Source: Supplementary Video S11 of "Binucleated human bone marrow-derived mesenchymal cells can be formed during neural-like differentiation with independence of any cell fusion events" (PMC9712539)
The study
The authors culture mesenchymal stromal cells from the bone marrow of healthy human donors (passage 3-4), place them in a neural induction medium (retinoic acid, dibutyryl cAMP, BDNF, GDNF, IGF-1), and follow cell shape and nuclei by live imaging.

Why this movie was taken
It is one of a set following individual cells with a labelled nucleus. Cells were electroporated with histone H2B-GFP, which marks chromatin (green); only transfected cells show it. The green is overlaid on a grey transmitted-light image (phase contrast by its look) showing all cells. Single panel, widefield microscope, collagen IV-coated surface. A white arrow in the first frame points to a cell with a green nucleus. Gridded dishes were used; the paper does not say whether the bright vertical lines are the grid. Images were taken every 30 min within the first 71 h after induction medium was added; no clock or scale bar is seen in the two frames checked, and many frames are repeats.

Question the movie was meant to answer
What are the shape and position of the nucleus within the cell over time, and how do they relate to any movement of the cell?

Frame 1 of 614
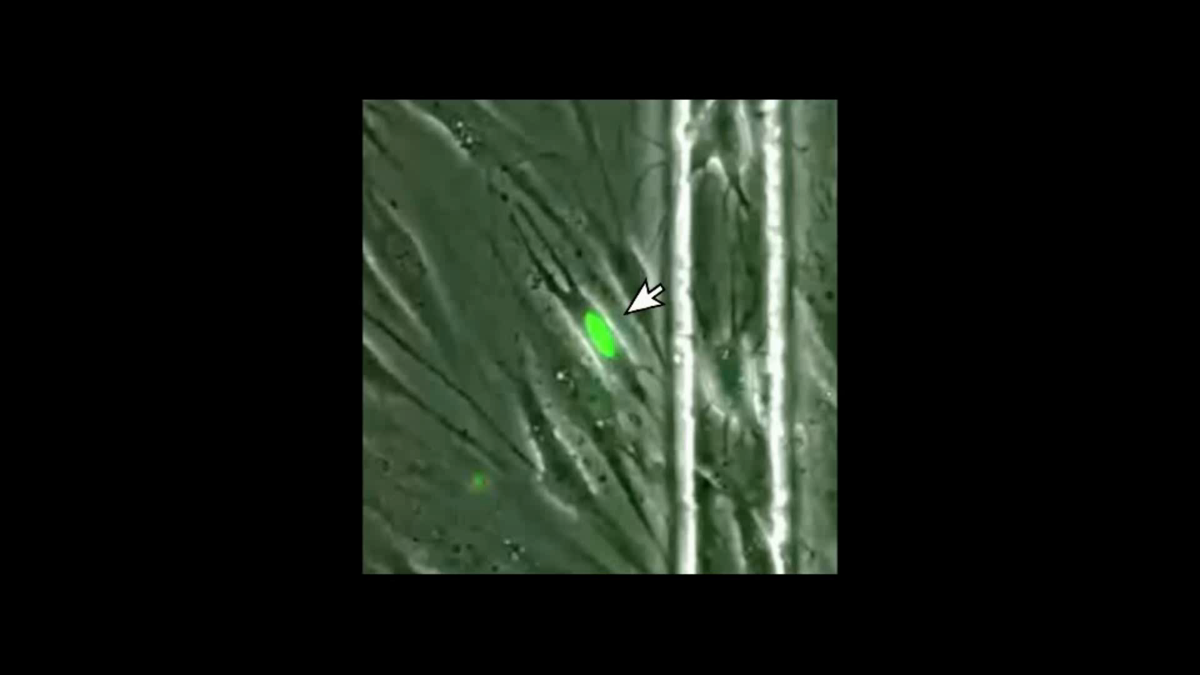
Mesenchymal stromal cells from bone marrow are fibroblast-like crawlers: actin and adhesions to the collagen IV beneath them hold the cell stretched, while microtubules and intermediate filaments help set where the nucleus sits. Forces from this cytoskeleton reach the chromatin through LINC complexes in the nuclear envelope and the lamina, so nuclear shape partly records how the cell is pulled or squeezed. The induction medium, through cAMP signalling, retinoic acid and growth factors, may loosen or rebuild that scaffold. The experiment asks whether the nucleus then changes shape or moves within the cell, and whether this goes with movement of the cell itself.

At the start, the marked cell is still an elongated, spread spindle, lying parallel to its close neighbours. Its nucleus, reported by H2B-GFP, is a smooth ellipse about twice as long as wide, aligned with the cell's long axis, as expected if the elongated body and its tension shape it. The single, unbroken outline fits interphase, although the signal is too saturated to read chromatin texture. Bright phase edges flank the nucleus, so the body is probably thickest there. On one side of the nucleus the cell appears to fork into two thin processes, though overlapping neighbours make its full outline uncertain. One frame cannot show whether it is migrating.

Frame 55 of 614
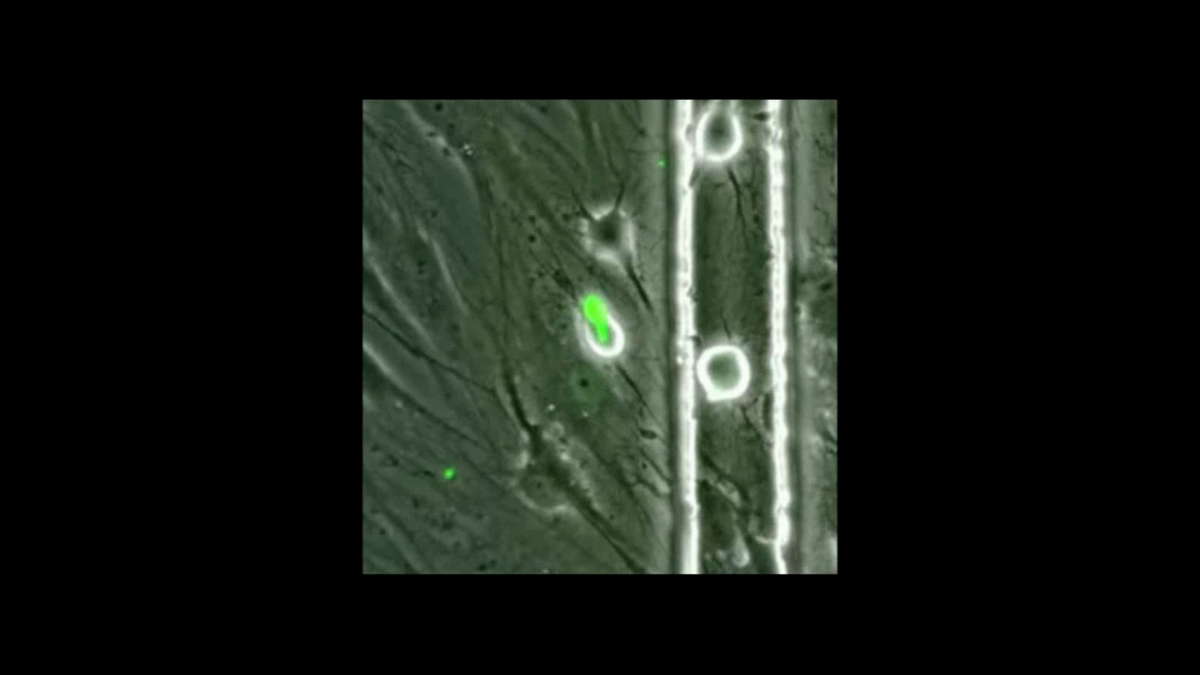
The marked cell is giving up its spread shape: its body draws in around the nucleus into a compact oval with a bright phase halo, meaning a thicker cell, while thin processes remain at its ends. Neighbours round up too, one of them much earlier, so the response is shared but not synchronous. Probably the induction medium weakens stress fibres and adhesions, and the remaining contractility pulls the cytoplasm inward.

The nucleus stays a smooth ellipse through most of this retraction. Only late does it shift to the end of the body facing the formerly forked processes, then become pinched, with a broad lobe beyond the haloed body and a narrower tail inside it. The body has barely travelled, so the nucleus is moving within the cell. Cortical actomyosin may be squeezing it into the base of a process, or microtubule motors pulling it. The unequal, connected lobes do not look like separating anaphase chromosomes, though early apoptotic distortion remains possible.

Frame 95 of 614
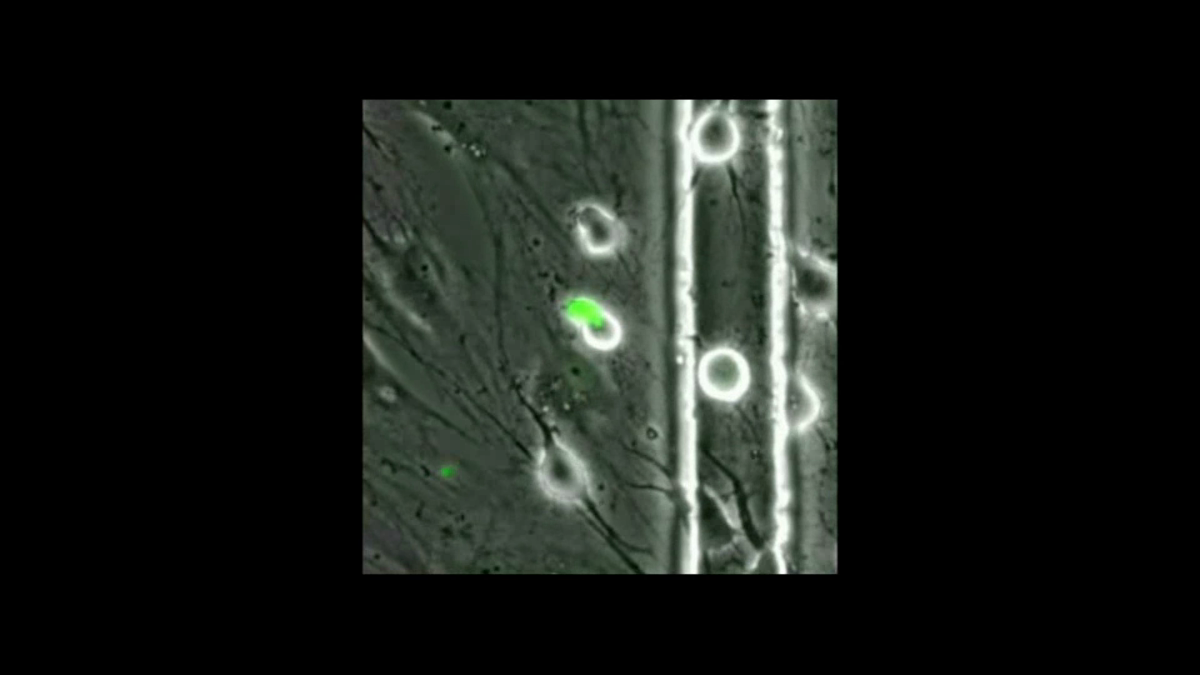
The marked cell keeps its nucleus in one end of a single elongated body and reshapes it slowly and steadily. The H2B-labelled lobe beyond the brightly haloed cytoplasm broadens and swings outward while the narrow tail inside shortens, so the nucleus loses about a fifth of its length, as if chromatin were passing gradually through a constriction. A faint phase rim follows the lobe, so it probably fills a thin-walled protrusion of the cell; in the same kind of cell, protrusions formed by the moving nucleus are almost devoid of actin filaments (PMC10848534). The haloed body shrinks and rounds but hardly travels, and its opposite process fades from view early on. This is therefore mainly nuclear reshaping and displacement, not migration. Cortical contraction around the cytoplasm could push the nucleus into the protrusion; microtubule motors could pull it. The single, persistent mass argues further against mitosis and shows no fragmentation typical of late apoptosis.

Neighbours show two outcomes of the same retraction. The nearest cell loses its processes and becomes a ring-like, rounded body, whereas a broader cell gathers into a teardrop but keeps two long processes, a neuron-like outline that probably reflects adhesions surviving at its tips rather than new outgrowth. Cells beyond the grooves begin rounding only now.

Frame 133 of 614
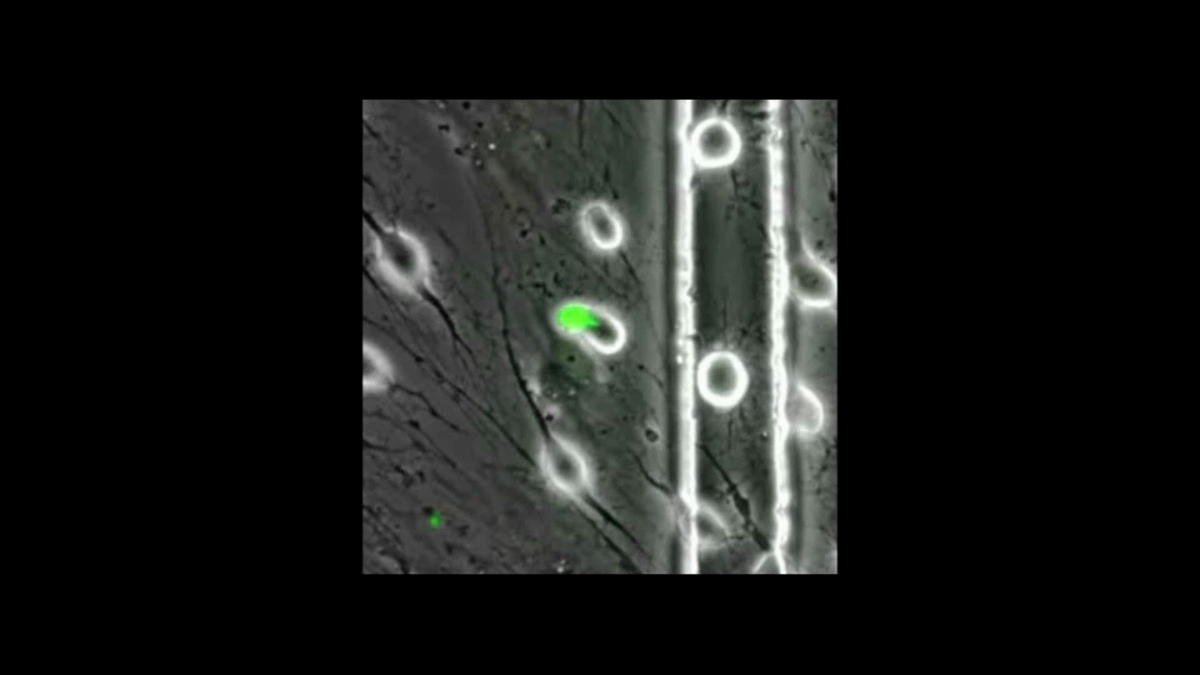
The marked cell holds its nucleus at one pole, and a phase halo now surrounds the H2B-labelled lobe as well as the cytoplasmic body. This supports one elongated cell with an eccentric nucleus, probably covered by only a thin layer of cytoplasm. For most of the interval the nucleus holds its position, still tapering into the body. Then the lobe swings sideways and rounds while the body lengthens, with little net travel. Such a late reorientation could come from renewed cortical contraction or motor pulling, which the label cannot separate.

Retraction also reaches the broad, flat cells farthest from the grooves. One first bulges at its edges, then gathers into a compact body with processes at both ends; its several trailing strands appear reduced to one main process, again favouring retraction over outgrowth. A dim, flat nucleus beside the marked cell, probably with a dark nucleolus, stays spread, so the response remains uneven.

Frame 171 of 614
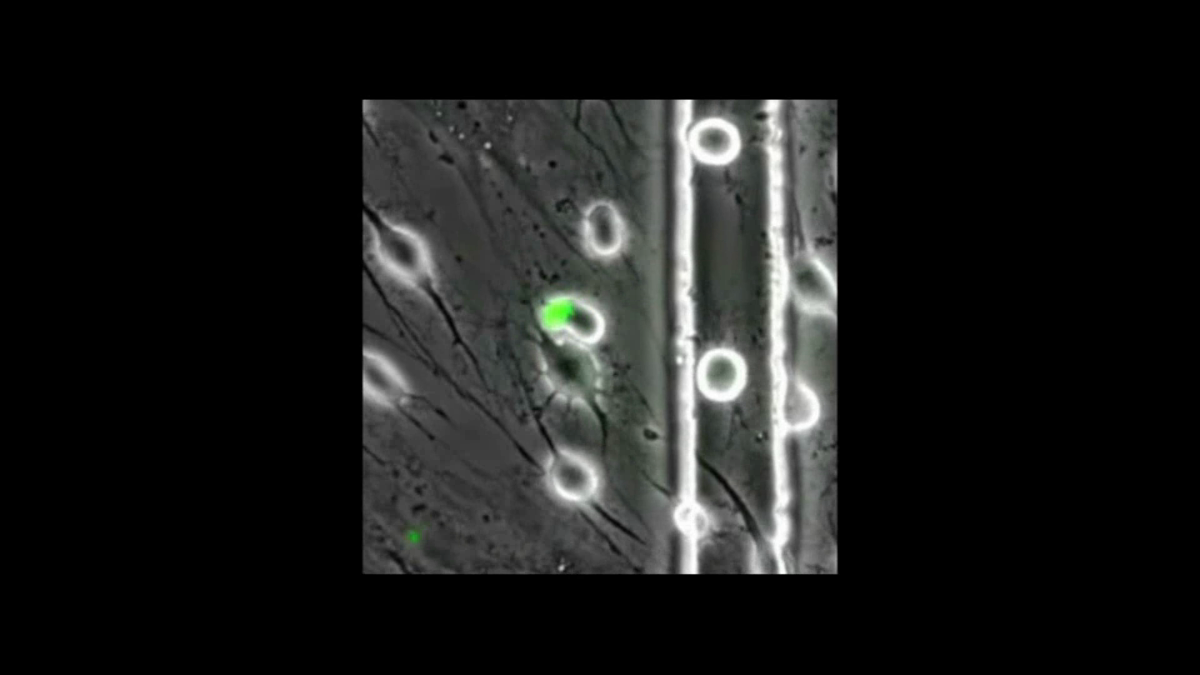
The marked cell finishes drawing its nucleus into one pole. The H2B-labelled tail that reached into the cytoplasm persists at first, then disappears, leaving one compact mass with a blunt inner edge facing the body. Probably the constriction relaxed or the trailing chromatin was pulled through, although tilting of the nucleus could also hide a tail. The nucleus then stays at that pole while the whole cell bends and shifts by less than its own length, so nuclear position is changing more than cell position. There is still no chromatin fragmentation.

The flat neighbour with the dim nucleus now responds too, after a long delay. It darkens and its edges lift, then it contracts quickly into a denser body. Its margin bows inward between several thin strands, as expected of a cell under tension held at surviving adhesions; these processes are therefore left behind by retraction rather than grown out. The two-process neighbour below rounds, lengthens and rounds again without losing its processes, so its body remains mechanically active.

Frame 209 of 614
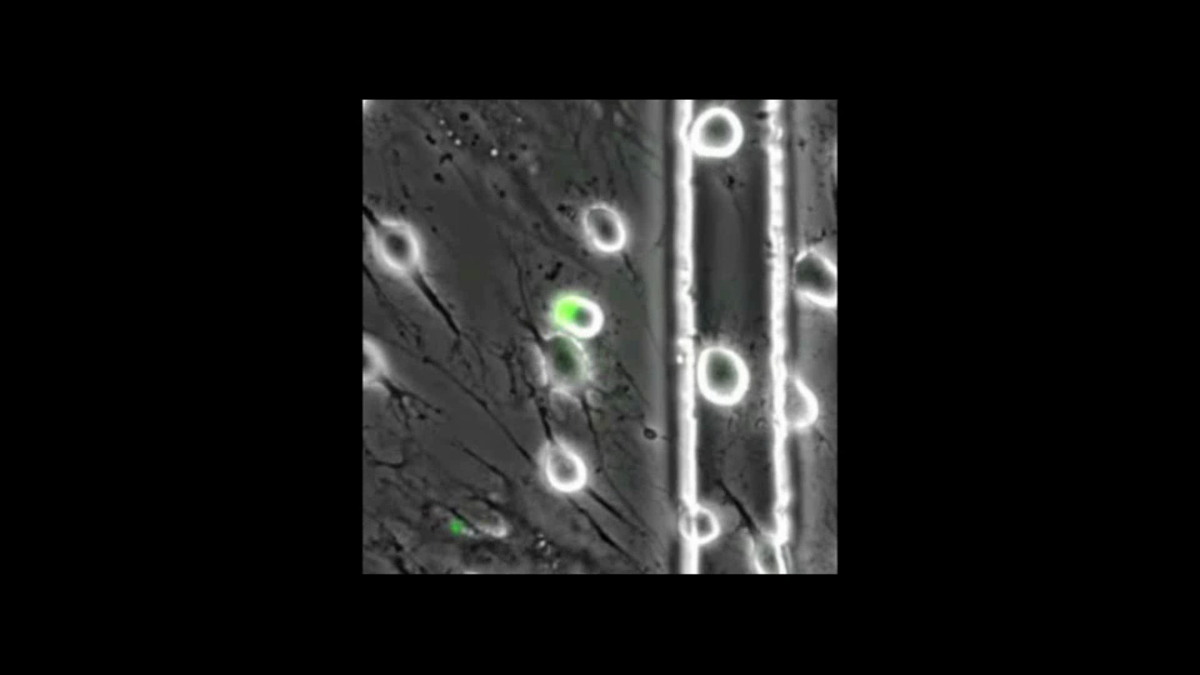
The marked cell keeps its nucleus at one pole, but that pole is now mobile. The H2B-labelled mass first holds its place, then slides around the rounded cytoplasm, bending into a crescent against it, swings to the side nearest the spread neighbour, and quickly returns as a compact oval. The cell barely travels, so nuclear repositioning still does not mean migration. With few adhesions left, cortical contraction could turn the whole cell, or motors could move the nucleus around inside it; the shared halo cannot separate these. The reversal argues against steady, directed transport, and a single mass persists.

The neighbour beside it narrows further and its strands thin, while the thick process in the groove shortens late, both fitting continued retraction. The two-process cell again rounds and becomes a teardrop without losing its processes.

A small H2B signal elsewhere moves steadily, and a slender body appears beside it. It could be a compact transfected nucleus or a labelled fragment carried by a cell.

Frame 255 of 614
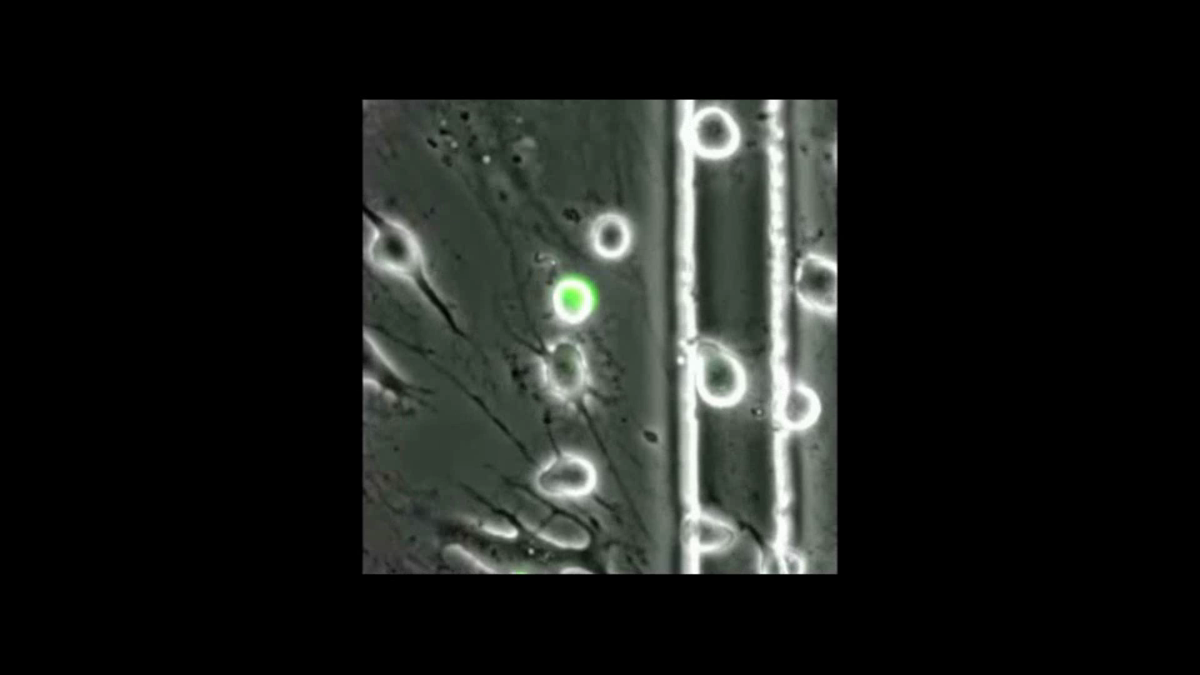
The marked cell's nucleus keeps moving without the cell travelling far. The H2B-labelled mass swings from the side of the cytoplasm to its far end, away from the spread neighbour, then partly back, and holds there. Late and abruptly, the cell becomes a compact sphere, with the label overlapping its centre and spilling past one edge. The nucleus may have been drawn back toward the middle, or the weakly attached cell may have tipped so that nucleus and cytoplasm lie one above the other; a widefield image cannot tell these apart. One unfragmented mass still argues against division and late apoptosis.

The spread neighbour narrows further among fine strands, probably retraction fibres. The groove cell rounds fully, then extends a thin-edged bulge, perhaps a bleb or a new protrusion. The two-process cell's upper process thins before its body stretches sideways.

The small H2B signal moves away from the slender body, weakening my earlier pairing of the two; that body now looks more like one of several lifting edges of a retracting flat cell.

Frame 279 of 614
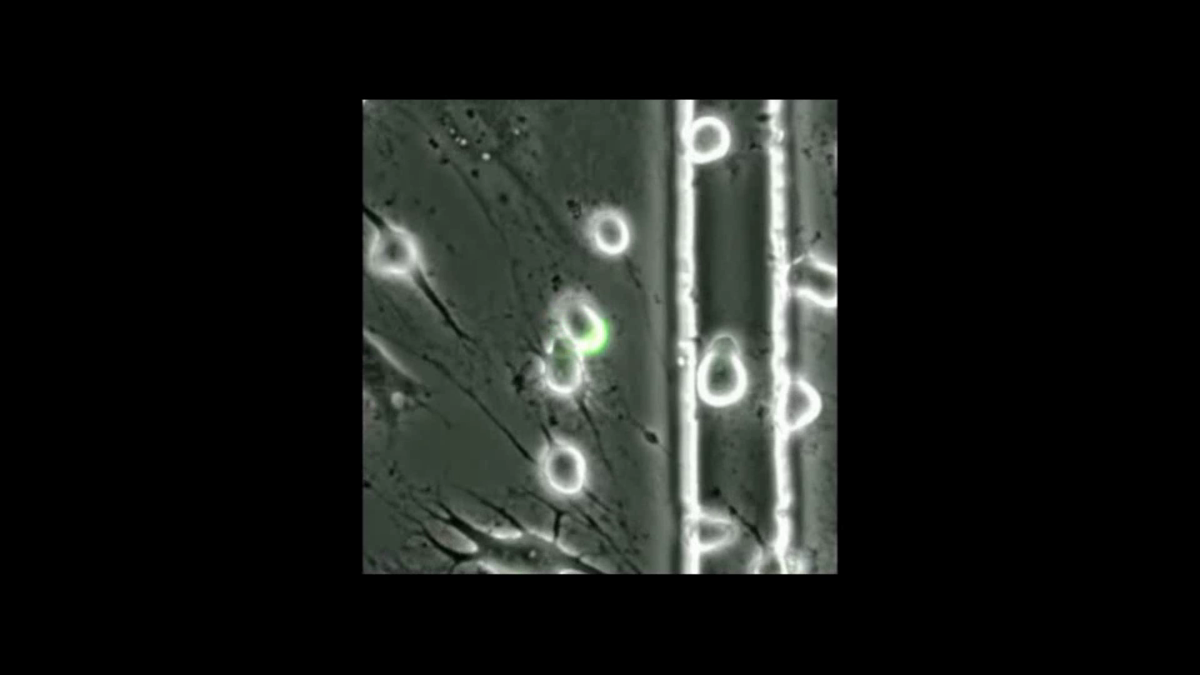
The marked cell's nucleus flips from one side of the cell to the other, this time along with a short displacement. From its central position, the H2B-labelled mass reappears at the end away from the spread neighbour. Then the cell shifts toward that neighbour, by less than its own diameter, with the nucleus now on the leading side. Last, the nucleus curves as a crescent along the flank while a pale, thin bulge, perhaps a bleb or lamella, appears on the opposite side. The central position was therefore brief, not a lasting recentring. Whole-cell rolling on weak adhesions or nuclear movement around the cortex would both fit, and the path between images is unseen. The mass remains single.

The neighbour rounds further, its fine strands shorten, and it now touches or overlaps the marked cell. The groove cell's clear dome persists across images, unlike classical blebs, which usually retract within minutes. The large flat cell bows inward between strands, becoming multipolar by retraction, and the two-process cell rounds again.

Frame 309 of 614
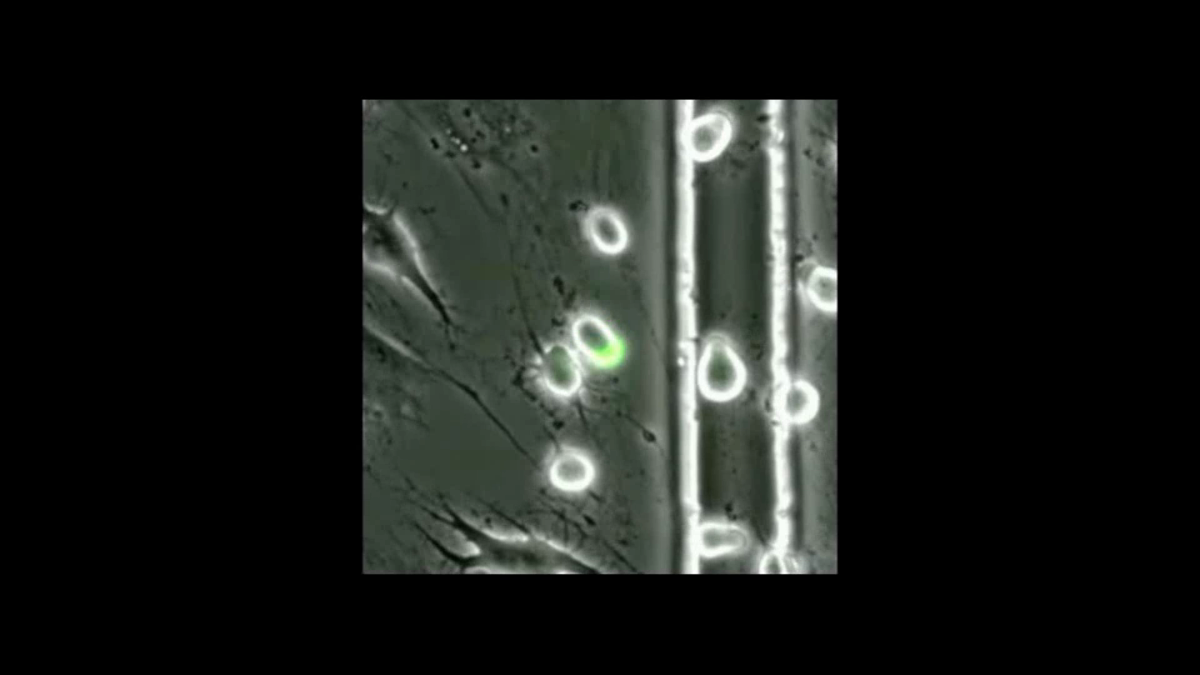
The marked cell now turns as a unit, with its nucleus staying at one pole. From one image to the next the pale bulge is largely lost and the cell becomes an elongated oval with the H2B-labelled mass capping the end toward the groove. Later its long axis tilts and the nucleus turns with it, while the cell moves by less than its own length to lie alongside the rounded neighbour. Because axis and nucleus rotate together, whole-cell pivoting on weak adhesions fits this step better than motor transport around a fixed cortex. The bulge was therefore transient, and the nuclear mass remains single.

The compact, two-ended cell farthest from the grooves goes the other way. Its phase halo fades progressively, losing roughly two thirds of its extent, as the body stretches into a darker, thinner spindle along its old axis. This is respreading, probably through renewed adhesion and protrusion, so rounding is reversible in this cell. The cell below the marked one stays a compact oval. The groove cell's clear dome shrinks gradually, so it has not become a process, and the large flat cell loses some strands, as expected when residual adhesions fail.

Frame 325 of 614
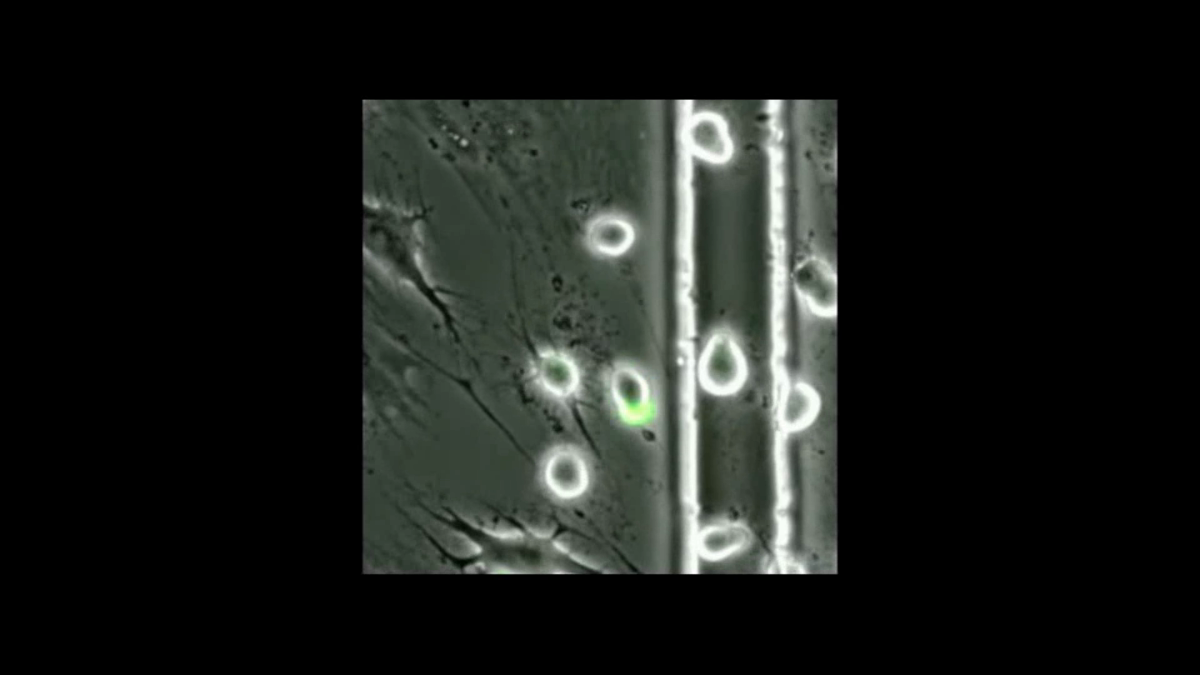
The marked cell now travels, leaving its neighbour in two steps of similar direction, about one cell length in total over roughly an hour, with its H2B-labelled nucleus capping the leading pole throughout. The earlier rule that nuclear position changes while the cell stays put therefore no longer holds. Other cells keep their places, so this is real displacement. Active crawling is possible: spreading fibroblasts usually place the nucleus toward the rear (PMC7463699), whereas rounded cells derived from these stromal cells are reported to carry it at the front when they migrate (PMC10848534). Yet no protrusion is visible ahead of the nucleus, so passive sliding of a weakly attached cell also fits. The rear halo weakens during the first step, perhaps as the rear flattens while it detaches. The nucleus stays a single cap.

The neighbour rounds into a smaller body with a short fringe, and its beaded strand is hard to see, leaving the terminal knob. The rounded cell below stretches sideways, then becomes compact again. The far two-ended cell goes on respreading: almost all of its remaining halo disappears and it flattens into a dark spindle with fine strands along its sides, probably small protrusions or attachment points gained as it thins.

